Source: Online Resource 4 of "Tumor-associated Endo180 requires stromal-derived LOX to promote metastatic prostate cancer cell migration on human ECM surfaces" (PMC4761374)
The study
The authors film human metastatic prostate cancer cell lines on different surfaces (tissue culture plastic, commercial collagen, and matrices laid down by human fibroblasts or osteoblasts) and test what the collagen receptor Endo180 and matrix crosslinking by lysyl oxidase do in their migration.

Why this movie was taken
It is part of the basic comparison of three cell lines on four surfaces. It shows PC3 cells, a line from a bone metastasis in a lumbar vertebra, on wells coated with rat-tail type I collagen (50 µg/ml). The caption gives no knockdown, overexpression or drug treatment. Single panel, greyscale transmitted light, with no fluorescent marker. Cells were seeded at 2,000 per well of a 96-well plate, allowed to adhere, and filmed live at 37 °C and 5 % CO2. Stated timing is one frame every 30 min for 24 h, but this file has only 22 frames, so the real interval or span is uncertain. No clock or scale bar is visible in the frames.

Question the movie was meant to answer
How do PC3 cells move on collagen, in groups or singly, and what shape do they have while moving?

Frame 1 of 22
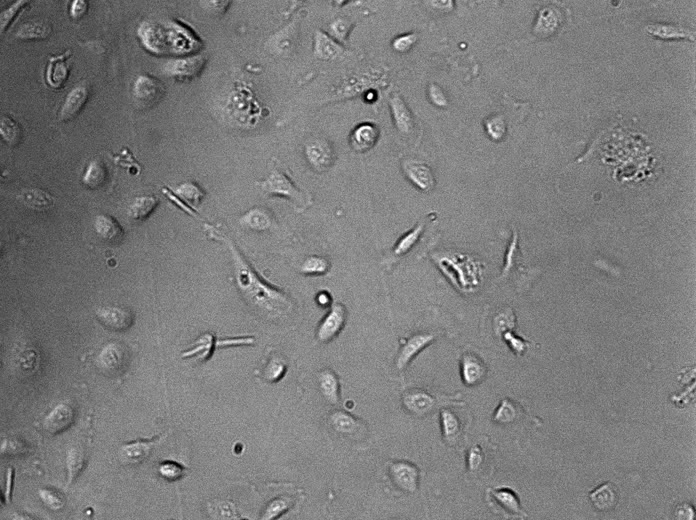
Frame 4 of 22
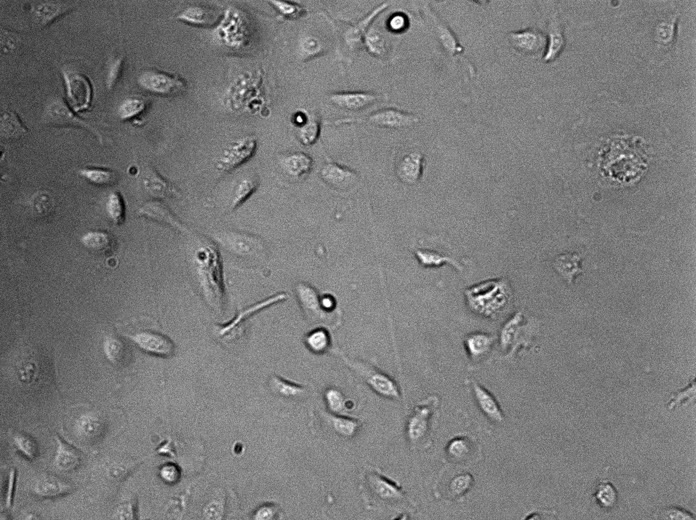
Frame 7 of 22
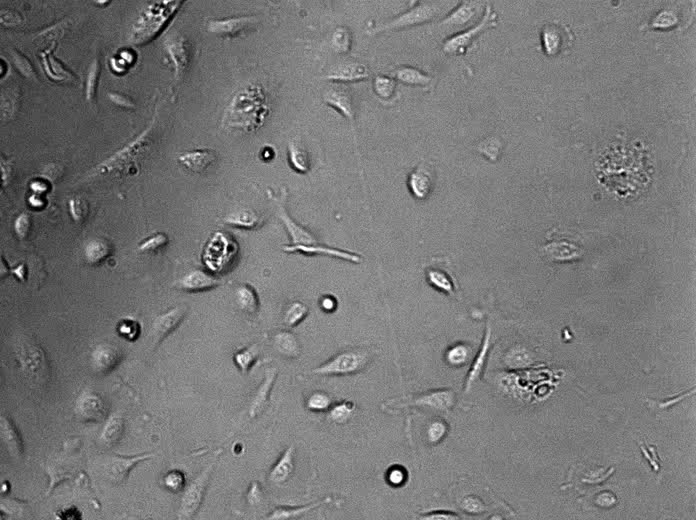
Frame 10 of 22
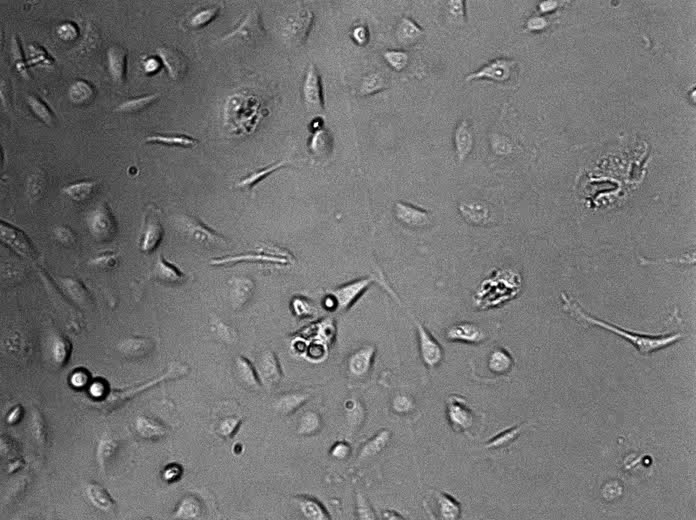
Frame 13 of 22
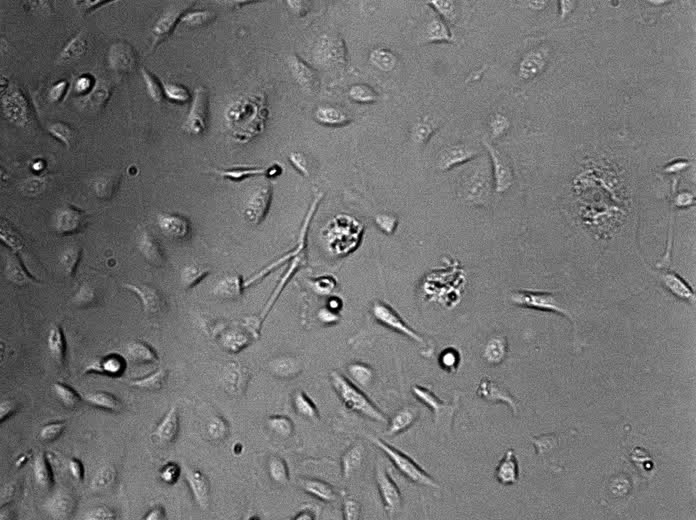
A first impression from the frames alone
Cells sit as collars or crossbars around rods, possibly frustrated phagocytosis of stiff material. Seen: a cell body repeatedly sits across or around part of a straight rod that projects on both sides (ring-like in frame 1, crossing in 5, a mid-rod swelling in 16 to 18 and 21). The rods also tilt or shift while cells touch them. Known: phagocytic cells that meet fibres too long to engulf can wrap and stay attached, and Endo180 binds and internalises collagen. Inference: if the rods are collagen aggregates, the collars may be uptake attempts rather than only contact guidance. The rods' makeup is unknown, and a cell lying over a rod could look the same.

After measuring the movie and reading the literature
Cells cross and shift a loose rod
In a film of prostate cancer cells on collagen, cells cross one straight rod in at least 6 of the 19 frames where it can be measured, but nothing shows that they try to swallow it, and ordinary contact with a stray object explains it as well.

The test that would decide this claim, depth imaging of membrane around the rod, cannot be run on this movie, and neither the rod's makeup nor cell identity can be checked. What follows concerns one rod in one field.

PC3 cells were filmed on a thin collagen coat. Left of centre lies a straight, blunt rod. The first reader saw collars on it and suggested failed attempts to swallow stiff collagen.

The rod and the contacts are there. In the 19 of 22 frames where its ends can be marked it is 74.8 +/- 5.0 px long (range 63-83) with steady width. It turns and shifts by far more than the picture drifts. Cell material projects on both sides of it in 6 of 19 frames (1, 5, 8, 16, 17, 21), and other frames show side or end contact.

A single repeated collar is not there. The six crossings are a crescent, bars, a whole spindle cell and small cross-pieces. The rod can be seen through most of them, as it would be with a cell above or below, or with a thin wrap. Cells are only slightly denser beside the rod than at random places (0.39 against 0.31; 2 of 19 frames at p <= 0.05). No cup, no advancing cover and no shortening is seen. The authors call this coating non-polymerized, so a rigid rod this thick is not its expected form.

I favour a loose, probably inert object that cells cross and probably shift, but that is inferred. Against it: the rod's midpoint jumps 74 px between frames 5 and 6, frames 13-15 cannot be followed, the length comparison rests on one spindle cell, and a look-alike straight process is seen in frame 21 but not in 20 or 22. The rod may be a stiff cell process or remnant.

None of five other movies, viewed as sampled frames, shows a clear match; one short loose rod appears in VCaP on collagen.

The paper does not mention the rod in the passages read, although its Fig 2a still, matching frame 6, shows it. Fig 3 shows PC3 to be fastest on collagen, which makes frequent chance contact plausible (inference). Cells wrapping suspended fibres (PMC10497540) and macrophages failing to swallow rigid ones (PMC12998087; PMC6549298) are documented with depth imaging or filmed tip uptake. This movie has neither, and nothing new is demonstrated.

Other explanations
1. The rod is a cell, a stiff trailing process or a dead cell remnant, and the crossing pieces are its body or neighbours: about 23 %. For: PC3 make long straight tails on plastic; look-alike processes in frames 13, 14 and 21. Against: no taper, no consistent nucleus-like swelling, length steadier than the single spindle compared.
2. Frustrated phagocytosis or receptor-driven uptake of a collagen aggregate: about 4 %. For: PC3 express Endo180; a spread cell covers one end in frames 10-11. Against: no cup, no advancing cover, no shortening; the paper calls the coating a low concentration of non-polymerized collagen, so a rigid rod this thick is not its expected form.
3. Protrusions wrapped around the rod without uptake: about 3 %. Known on suspended fibres; no depth information here, and 30-60 min sampling cannot show coiling.
The first explanation and rival 3 differ only in 3D geometry, which this movie does not record.

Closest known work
Nearest opened: PMC10497540 (passages): protrusions coil around suspended fibronectin-coated fibres 200-3000 nm wide; it cites enhanced coiling by metastatic cancer cells. Same: cell material around a fibre. Differs: fixed suspended fibres, 3D imaging.
PMC12998087 (opened, passages): rat alveolar macrophages on silver nanowires contact the tip, draw it into a pouch and stall if it is rigid and too long. Same: a cell stays with a fibre longer than itself. Differs: professional phagocyte, tip uptake seen, 1 frame/min.
PMC6549298 (opened, passages): macrophages with asbestos longer than 10 um, partial internalisation shown by confocal stacks; cites monkey epithelial cells that phagocytosed long fibres. Differs: labelled fibre, depth imaging.
Not opened, abstract openings only: PMC3724483 (nanowires, frustrated phagocytosis), PMC9033714 and PMC4635314 (Endo180 collagen endocytosis), PMC5668372 (platelets pull and kink fibrin fibres).
Left as new: nothing demonstrated; only an untested possibility of mid-shaft wrapping of a loose rod by PC3 cells.

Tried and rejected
Flank occupancy against 500 random placements per frame: slight excess only (0.39 against 0.31; 2 of 19 frames at p <= 0.05). A fixed contact site: flank peak at 0.17-0.40 from end A in 11 of 19 frames, other peaks at 0.07, 0.56-0.62 and 0.85-1.0, but end labels in 16-22 were partly chosen by the collar, so biased and not used. Ridge contrast as a crossing test: cannot separate over, under and wrap; its noise patch contained cells in some frames (bgSD 6.8-29.5), so the fraction above noise (0.54-1.0) is unreliable. Global drift: rejected, at most 4.6 px. Suspected crossing on osteoblast ECM frame 15: crop missed it, so not counted. Physical size: about 0.45 um/px by eye from the Fig 2a bar, rod about 34 um; not relied on.

